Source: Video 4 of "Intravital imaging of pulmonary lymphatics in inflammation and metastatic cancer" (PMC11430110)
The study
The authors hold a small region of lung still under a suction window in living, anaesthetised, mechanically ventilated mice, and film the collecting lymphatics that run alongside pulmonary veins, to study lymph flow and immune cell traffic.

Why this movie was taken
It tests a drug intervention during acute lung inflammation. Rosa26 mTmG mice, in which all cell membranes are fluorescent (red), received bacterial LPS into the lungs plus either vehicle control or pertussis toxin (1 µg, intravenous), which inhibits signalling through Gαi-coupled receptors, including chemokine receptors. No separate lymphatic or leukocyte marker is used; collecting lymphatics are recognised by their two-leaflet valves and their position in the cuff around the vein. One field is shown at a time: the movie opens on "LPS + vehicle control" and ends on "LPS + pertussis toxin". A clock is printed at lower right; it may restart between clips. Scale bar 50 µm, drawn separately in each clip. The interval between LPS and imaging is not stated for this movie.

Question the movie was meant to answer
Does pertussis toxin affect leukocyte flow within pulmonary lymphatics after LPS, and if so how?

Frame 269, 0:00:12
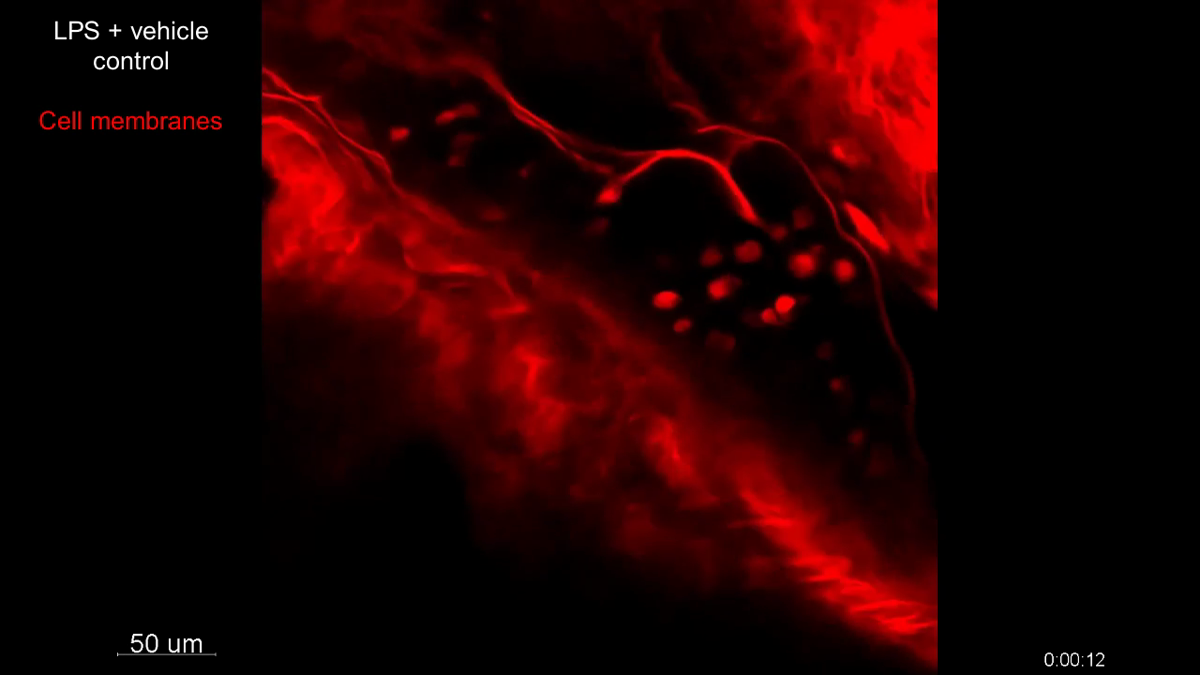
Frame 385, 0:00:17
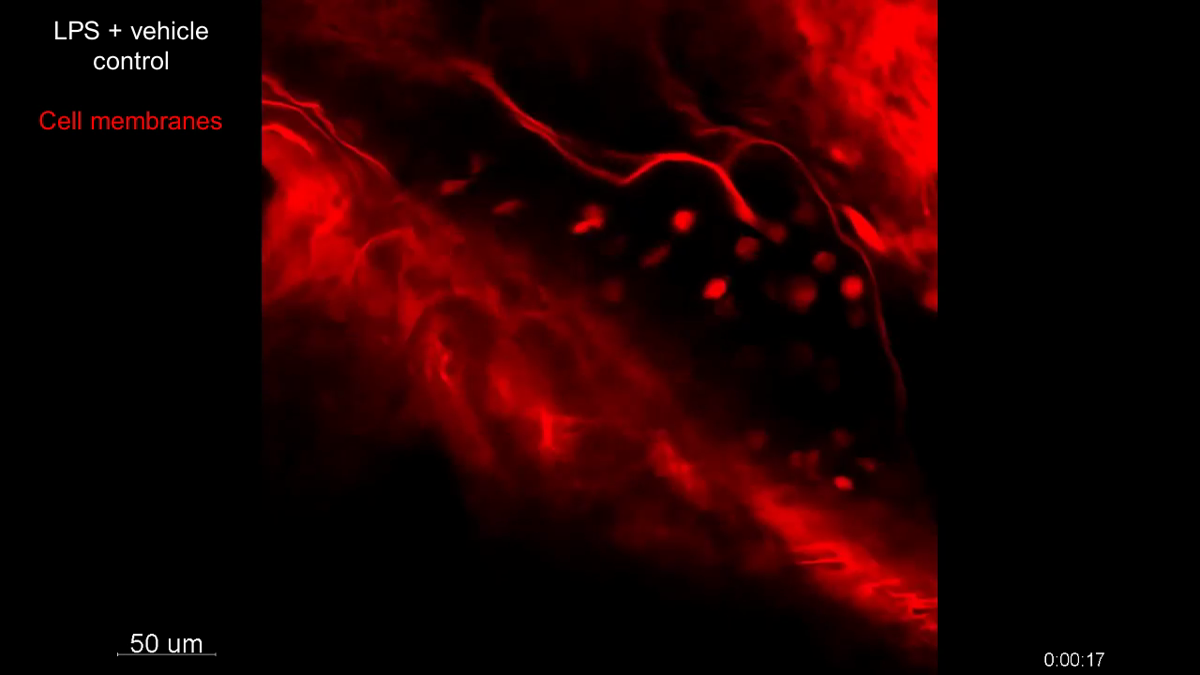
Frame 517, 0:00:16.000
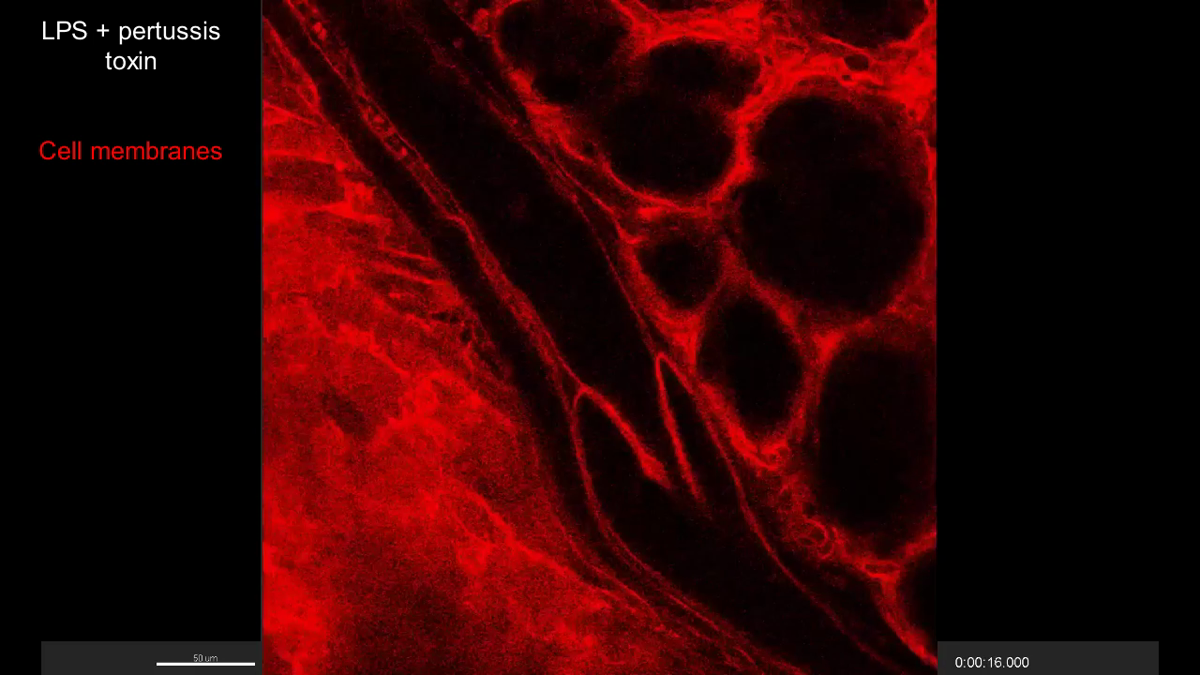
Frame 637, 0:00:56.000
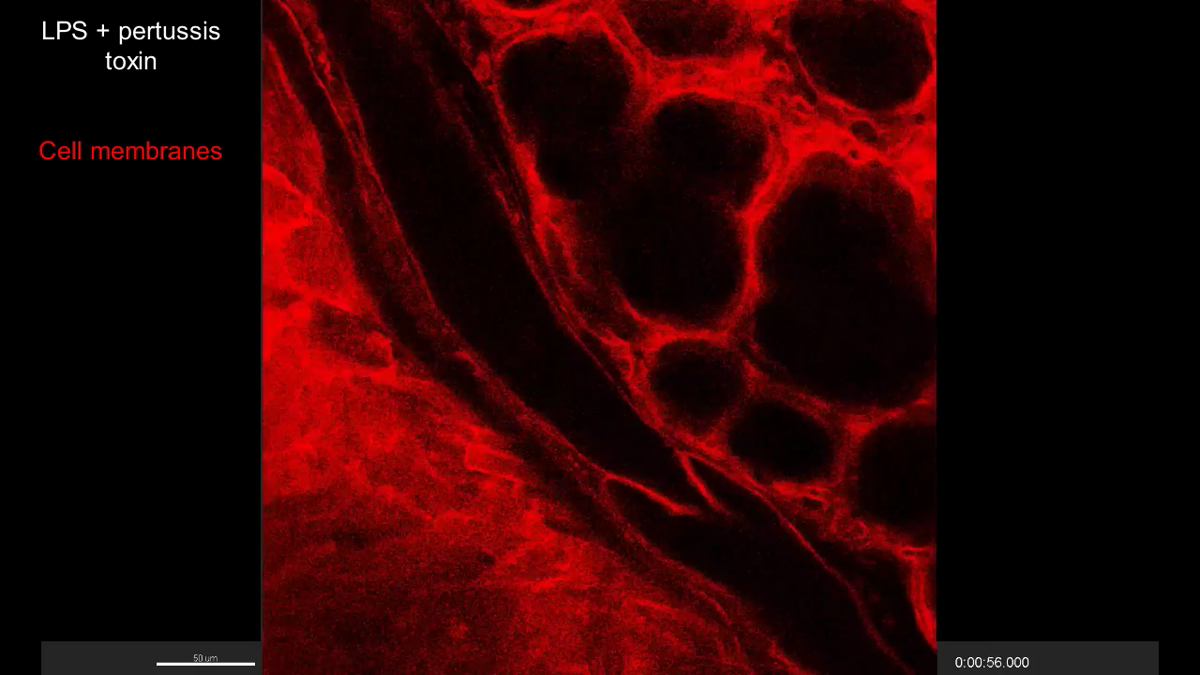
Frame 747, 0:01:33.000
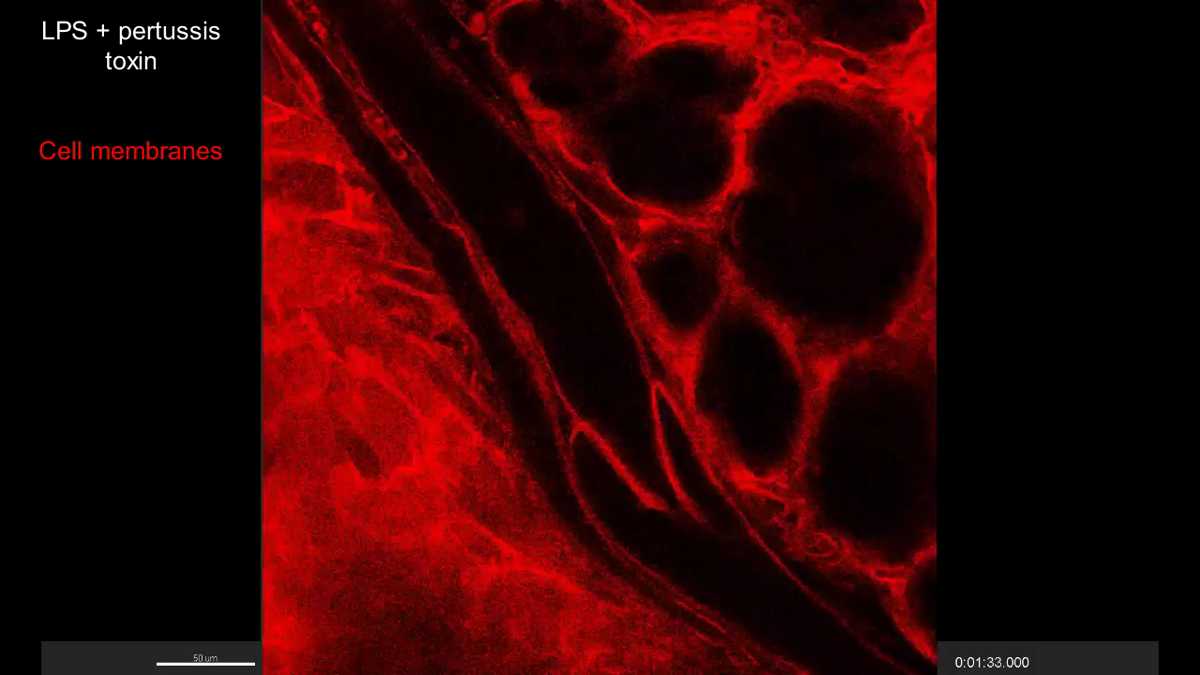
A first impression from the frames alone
The toxin clip's one-second clock may not be real time, so the cell-free period may be much shorter than 94 s. Seen: the toxin clock advances about 1.000 s for every three movie frames, always in whole seconds with zero decimals. Three movie frames is also about the time each control image is held (about 0.13 s). Walls and alveoli show one smooth stretch per image (compare frames 491, 517, 637, 747), not several ripples, and the kymograph bands recur every few images. Known: when timing metadata are missing, image software can fall back on a default unit interval. Inference: if this lung is ventilated near the control's rate of about 108 per minute, an image scanned over a full second would cover nearly two breaths and look wavy. Each image was therefore probably acquired in well under a second. Either there were pauses between images, or the clock is uncalibrated and the clip lasts nearer 12 s. This weakens my earlier statements about sustained absence and about the volume of new lymph that should have passed. The near-absence of cells compared with the control still stands.

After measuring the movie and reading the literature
Toxin movie's clock probably overstates elapsed time
Breathing and heartbeat motion in one pertussis toxin clip suggest, without proof from the raw file, that its 94 images stamped as 94 seconds were recorded in about 12 seconds, so this clip alone is weaker evidence of a lasting absence of cells.

One movie clip meant to show that pertussis toxin empties lung lymphatics of cells may cover much less time than its clock says. Raw timestamps, the ventilator log and the display orientation were unavailable, so this cannot be proved here.

The clip holds 94 images stamped exactly one second apart. Of the first reader's three reasons for doubt, one fails: toxin and control images are held equally long, but so are isotype and anti-Ccr7 images whose clocks run at 0.195 and 0.517 s. Smooth walls show only that each scan was brief; a scan followed by a pause looks the same. Breathing repeats every 4.06 images, meaning 114 breaths/min at 0.13 s or 105/min, aliased, at one second. The two unambiguous sibling clips measure 106/min, which slightly favours one second; Methods states 125.

The scan itself offers a better test. Rows are recorded in turn, so breathing is slightly out of phase down the image. Sampling fast enough gives that tilt one sign; sampling that makes breathing seem to run backwards gives the other. Control and isotype, whose clocks fix them as forward-sampled, tilt the same way. The toxin clip tilts with them for 4 of 4 reference images and in both halves, while its second rhythm tilts oppositely. Images 0.13 s apart predict both; one-second images at 105/min predict the reverse for breathing. The second rhythm is also steadier than in the two clips where it could be followed.

The test has limits. Anti-Ccr7 and knockout agree only at 107-108/min; at 124-125/min they would contradict it. Three further clips were ambiguous. Tilt sizes depart from theory, control tilts sideways as much as vertically, one control component had the wrong sign, and the control's second rhythm implies an oddly slow heart.

I favour a wrong clock at about 70%. Images 0.13 s apart match a published mode of this microscope, giving about 12 s in total. Why the clock would be wrong is untested.

If so, the clip is modest evidence by itself: at the lowest vehicle flow in Fig. 4B, about 10 cells/min (read), an empty 12 s would occur by chance about 13% of the time (my Poisson estimate). The paper's conclusion rests on five mice per group, and the journal version, PMC11837973, says counts were blinded over 10 minutes. Neither the preprint nor the journal passages I read mention the clock. This is a probable labelling artefact.

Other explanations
A. True 1 s time-lapse of brief scans, ventilator about 105/min (about 20%). For: rate matches control and isotype (106/min); exact round times fit a programmed interval; sibling clips also run at 0.2-0.5 s. Against: wrong row-phase sign unless this clip was displayed flipped; unusually steady second rhythm over 94 s.
B. True 1 s, ventilator at 75 or 135/min (about 4%). For: fits the sign. Against: outside the 82-125/min range of all readings.
C. Native images thinned by another factor (about 5%). For: 5x (0.65 s) would be 115/min with the right sign. Against: no clip opened shows it; not excluded.
D. Each image integrated over a full second (under 1%). Against: sharp tissue despite about 34-pixel breathing amplitude.
E. Smooth walls alone prove a wrong clock: rejected. A brief scan followed by a pause is equally smooth.

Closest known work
PMC11837973 (J Exp Med 2025, the same study; opened in part). Same: experiment and conclusion. It adds 30.3 or 7.7 frames/s modes, and says flow was counted over 10 minutes, blinded. The passages read do not mention the clip's clock; its video was not viewed. Left as new: only the suspicion about this clip's time stamps.
Not opened, seen in search only: PMC9216613 (pertussis toxin and dendritic cell delivery to lung nodes); PMC5886321 and PMC9329339 (video and microscopy metadata standards).

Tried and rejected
Equal hold time as evidence of equal interval: refuted. Breathing rate alone: 114 against 105/min, not decisive and slightly favours 1 s. Heart rate alone: too many aliases. Smooth walls alone: not decisive. Breathing steadiness: not decisive. Wild-type Ccr7, Csf1r and Video 2 as direction controls: ambiguous; wild-type gave an implausibly large slope (-0.95) that fits the sign rule at about 120/min but contradicts it at 110/min. Isotype second rhythm not tracked reliably. A faint speck in the toxin lumen stays put relative to the wall in 9 of 9 sub-period averages, so it cannot calibrate time; its nature is unknown. No cell count was made. My first draft gave 85% and counted anti-Ccr7 and knockout as independent controls; I lowered it because both have a 124-125/min reading.

